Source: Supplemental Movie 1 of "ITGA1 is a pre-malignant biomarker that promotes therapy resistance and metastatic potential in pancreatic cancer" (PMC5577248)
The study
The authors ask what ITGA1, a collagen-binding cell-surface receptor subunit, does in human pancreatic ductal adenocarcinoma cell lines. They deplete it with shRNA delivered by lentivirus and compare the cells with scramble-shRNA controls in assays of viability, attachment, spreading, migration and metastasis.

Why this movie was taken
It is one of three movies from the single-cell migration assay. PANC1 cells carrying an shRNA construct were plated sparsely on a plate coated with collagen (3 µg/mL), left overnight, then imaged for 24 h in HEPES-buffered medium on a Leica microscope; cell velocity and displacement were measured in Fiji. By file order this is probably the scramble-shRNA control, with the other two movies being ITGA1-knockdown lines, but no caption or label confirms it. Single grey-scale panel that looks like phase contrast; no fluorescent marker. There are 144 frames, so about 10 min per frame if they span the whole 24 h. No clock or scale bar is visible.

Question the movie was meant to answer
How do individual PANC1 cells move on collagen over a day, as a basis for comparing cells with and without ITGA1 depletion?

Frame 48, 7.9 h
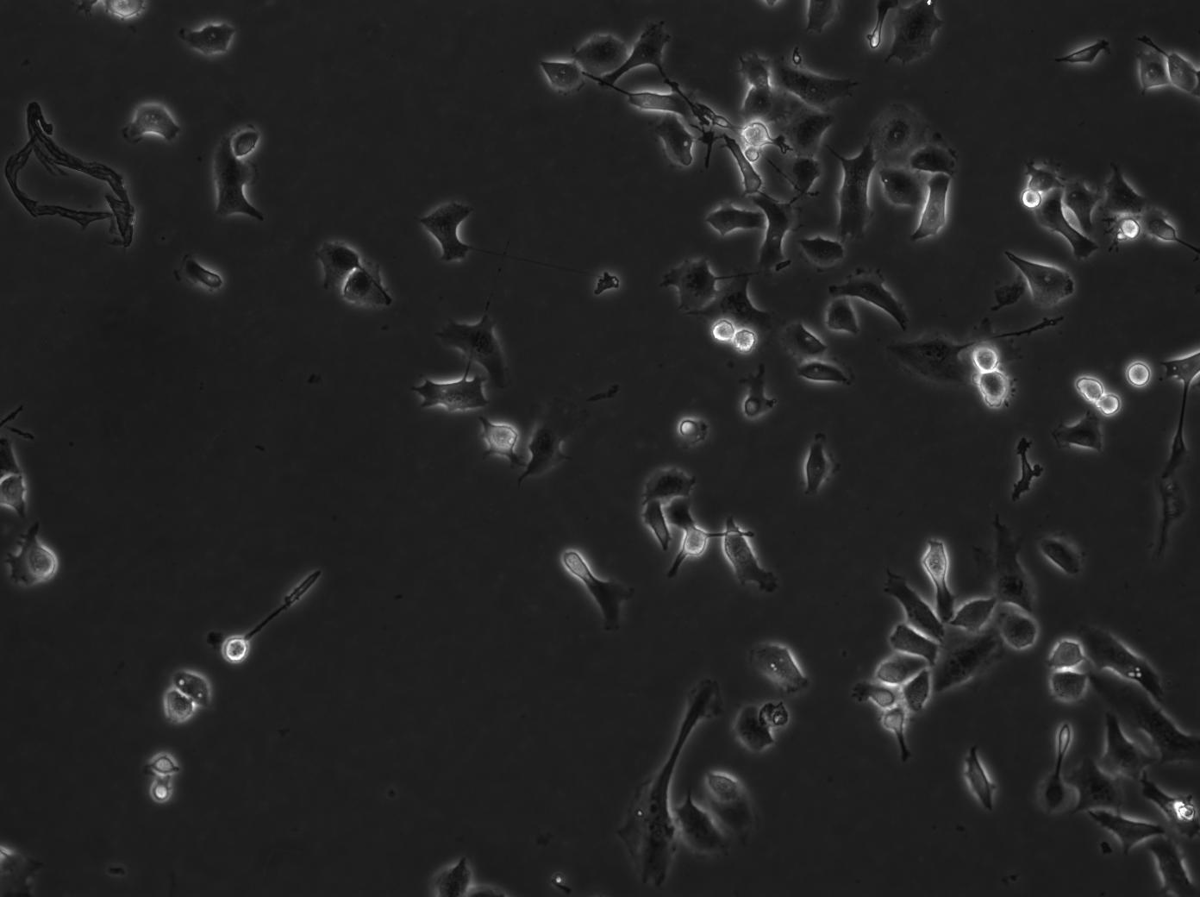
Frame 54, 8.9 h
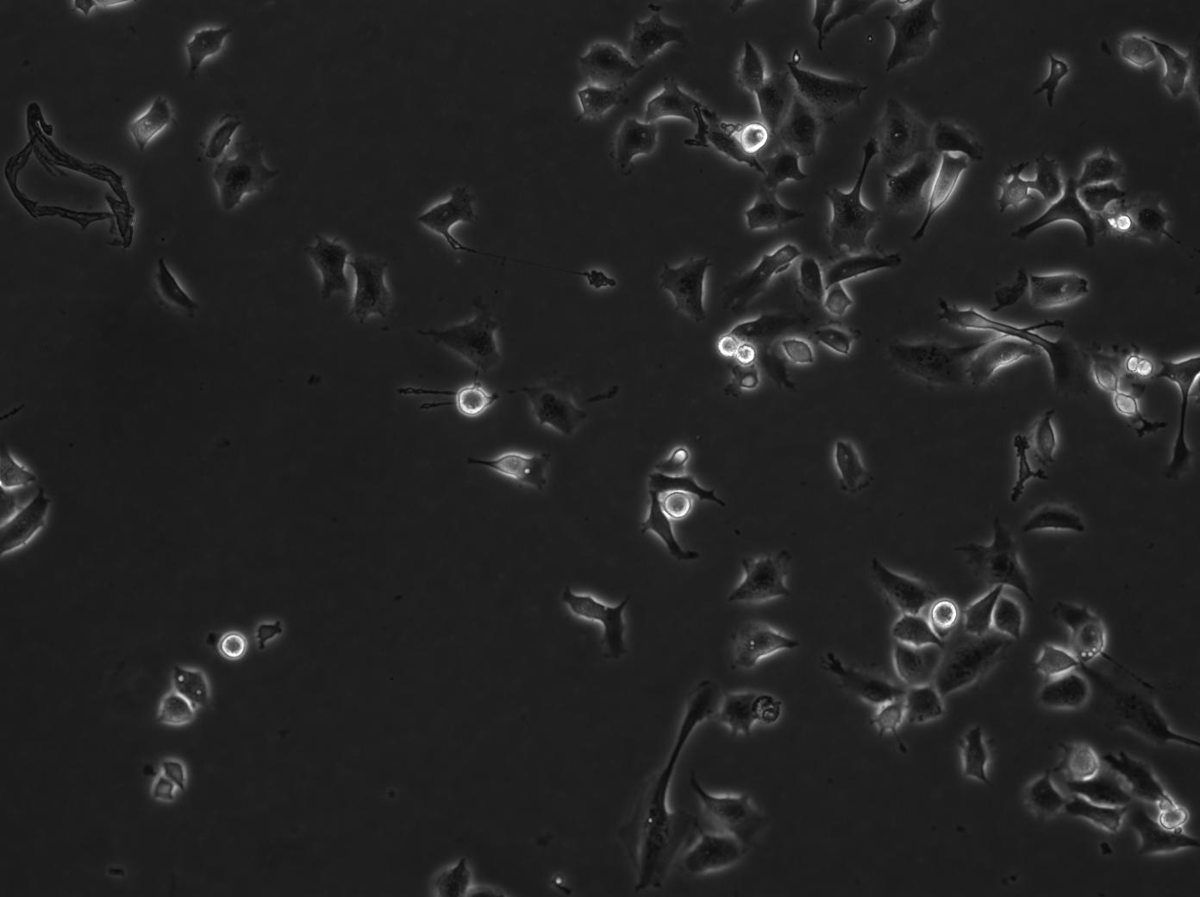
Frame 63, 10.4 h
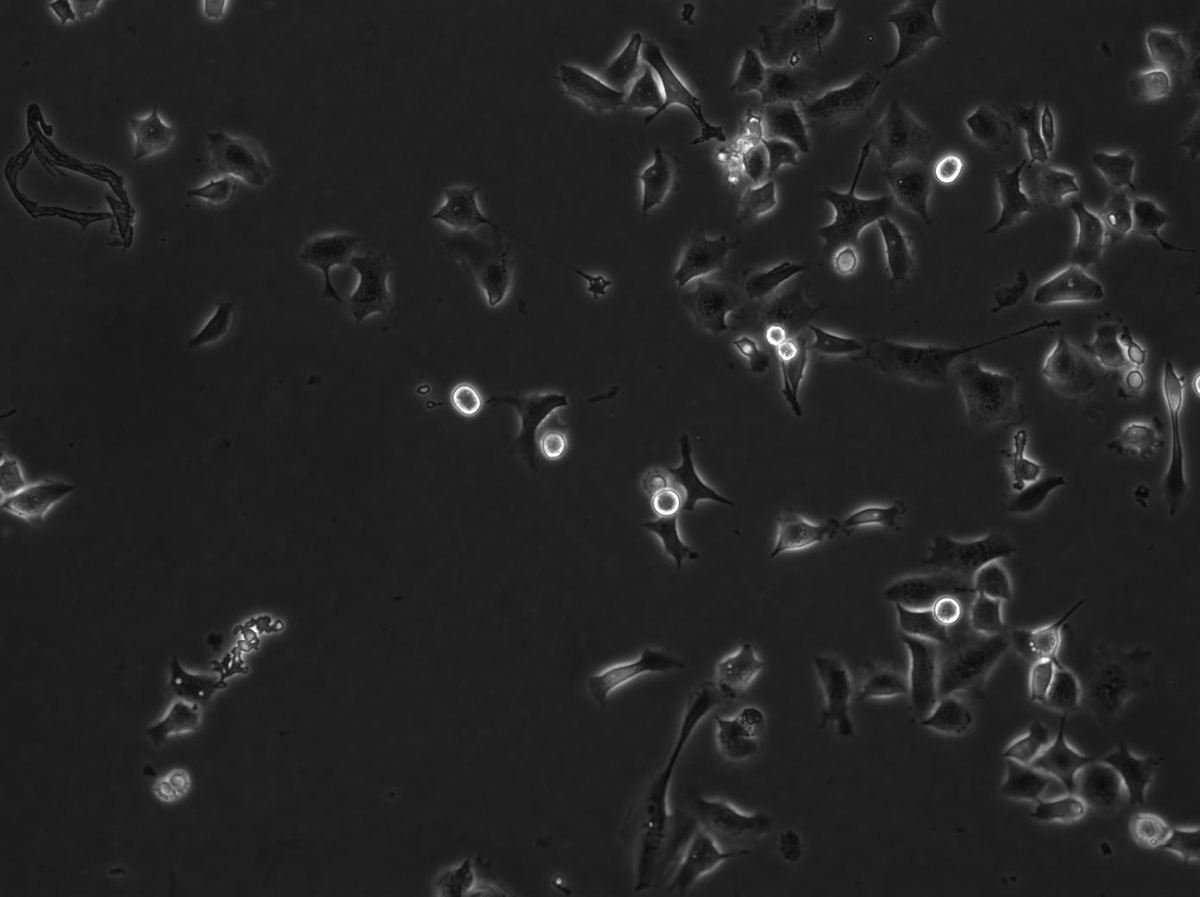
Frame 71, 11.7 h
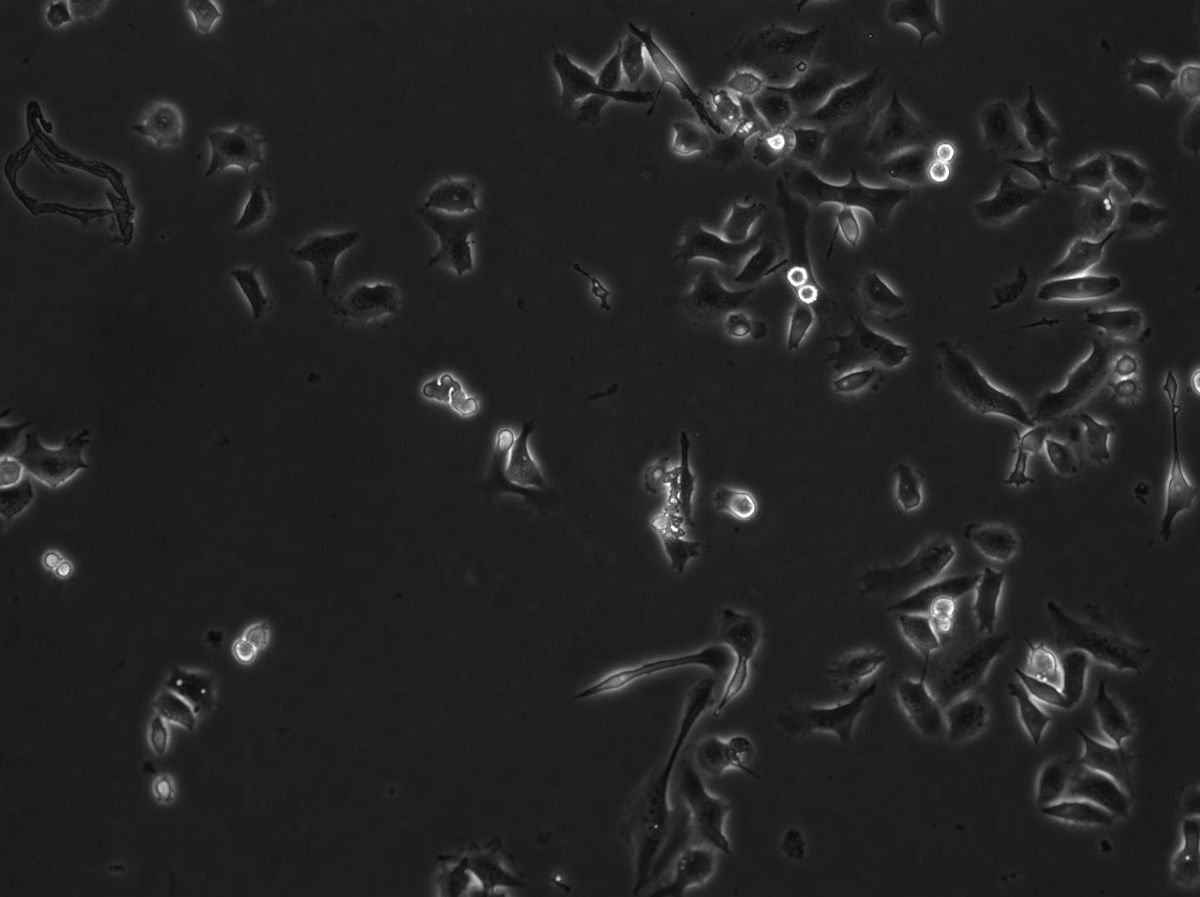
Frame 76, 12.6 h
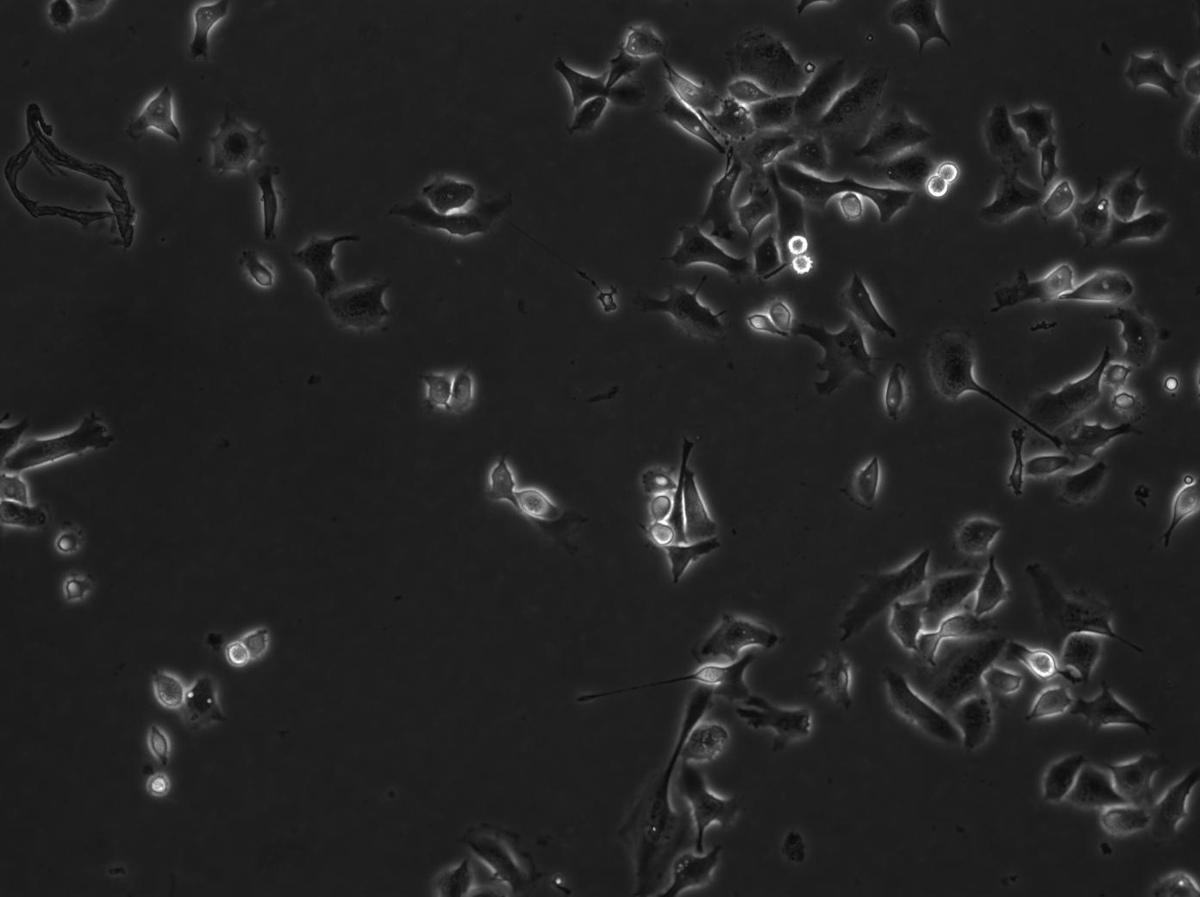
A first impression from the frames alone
Daughters that fail to spread still travel a long way in one direction while staying round. The frames show the tight bright pair staying round below the upper cluster until about 10.4 h, then moving almost steadily toward the top edge. It sits against an elongated neighbour at 11.6-12.6 h. From 14.3 h one ball continues on the same course through the cluster until it leaves the field at about 18.1-18.5 h. From contact-sheet positions the path covers more than a quarter of the field width. Other round cells and a fixed speck near the right edge hardly shift over the same hours, so stage drift does not explain it. A mitotic or unspread cell is expected to stay put. Inference: the ball may be carried or rolled on the surfaces of crawling neighbours, or move by itself with little adhesion (bleb-driven). If passive, tracking would count it as migration although it barely grips collagen, which matters in an integrin assay. The notes recorded only 'shifting with a neighbour' and thought the partner had re-spread. Identity between sheets is likely but not certain.

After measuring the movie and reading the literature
A crawling cancer cell carries two round daughters
In one case, two newly divided pancreatic cancer cells that stayed round moved for hours with one crawling neighbour; one flattened on open ground about 20 minutes after it was last seen round beside its sister, which travelled on with the neighbour to the edge of the picture.

Limits first: this is one long ride. The carrier was marked by eye on crops centred on the ball; blind tracking was not done, and z-stacks, viability and adhesion tests are impossible with this movie.

The observation is real. A PANC1 cell divides with vigorous blebbing at frames 43-47 and its two daughters stay bright and round. They remain together until frame 83. The lower then flattens on open collagen by frame 85; the upper goes on, still round, to the top edge at about frame 109. Net travel is 325 px, 27% of the field width, nearly straight from frame 60 (0.88, about 40 px/h). Whole-field drift is at most 3.8 px. Two other round bodies moved 6 and 24 px in about 3 h.

The close-ups suggest what moves it. A faint, spread cell lies against the mother before division and can be followed with the daughters until they leave. It stretches upward, pulls its tail free at frames 64-66, and the pair moves with its rear. It passes through the cluster with the ball, then rounds up beside it, and both exit. Carrier and ball move (80,-280) and (107,-307) px and are never more than 38 px apart. At the strictest interval the steps correlate 0.72 vertically but only 0.40 horizontally; shifted vertical controls reach 0.22. Frames 84-92 are crowded, so a hand-over is not excluded. I put passive carriage at about 80%.

Of five other candidates chosen by eye, one is a clear short tow: in Movie 3 a ball still for 3.3 h moves only after a crawling cell touches it; that pair later breaks up. One in Movie 2 is ambiguous and three show no long tow. An automatic survey found no relation between ball speed and nearby texture, but it recovered only part of the known ride. Frequency is therefore unknown, and unlabelled genotypes allow no statement about ITGA1.

The first reader's 'fail to spread' is too strong: one of the two daughters spread. That riding keeps cells from collagen is untested, since cause and order cannot be read from one event.

Fig 2D plots only mean displacement and velocity; Fig 3 is static; the supplement text has no movie captions. The passages read mention nothing of this. The nearest paper opened describes poorly attached daughters entering neighbours (PMC5505699); what remains is outside carriage. An unopened abstract says mitotic cells strengthen adhesion to neighbours (PMC10104879). Nine searches found no report of carriage. It is a good single example of plausible adhesion behaviour and a possible caution for cell tracking.

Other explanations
Probabilities are rough judgements and these five sum with carriage to 100%.
1. Ball moves itself by blebs: ~8%. For: knobbly outline at several frames; weak x correlation at one interval. Against: no lasting polarity seen, course follows the carrier, 2 of 2 other round bodies in this movie slow.
2. Handed between several cells: ~9%. For: crowding at 84-92. Against: one outline can be followed at 1-2 frame spacing.
3. Identity swap: ~2%. No competing bright ball close by from 84 to ~102.
4. Flow or stage drift: <1%.
5. Temporary engulfment: <1% for the whole path; the carrier outline surrounds the ball at 98-102, but it keeps its bright halo and lies beside the carrier at 103-108.
Separate question, health of the ball: it does not break up in ~10 h and its sister spreads, but dying cannot be excluded without dye. The carried pair in Movie 3 broke up at ~132-138. A dying ball could still be carried.

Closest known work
Nearest paper opened: PMC5505699 (passages): dividing cells or new daughters with poor adhesion enter adherent neighbours (mitotic entosis). Same: a rounded daughter bound to a spread host. Differs: internalised there, carried outside here. Left as new: hours of towing of a post-mitotic pair, seen once.
Not opened, abstract opening only: PMC10104879, mitotic cells weaken matrix adhesion and strengthen adhesion to neighbours; would explain the attachment, though our daughters are hours past division. PMC6364505, crawling Dictyostelium carry adhesive micro-cargo; same principle, different cell and cargo.
Nine searches found no report of carried daughters; weak evidence of absence.

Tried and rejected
Bright-area linking and Gaussian-peak linking lost the ball and followed wrong cells; replaced by the seeded ring template. The survey of bright tracks (47, 52 and 39 tracks) gave no clear relation of speed to nearby texture (r 0.20, 0.02, 0.23); it includes half-spread cells and caught only frames 64-83 of the known ride, so it did not recover its own positive case in full and settles nothing about frequency. Candidates in main frames 84-132, Movie 2 near (490,250) and Movie 3 near (1115,542) showed dividing or jostled cells without long towing.

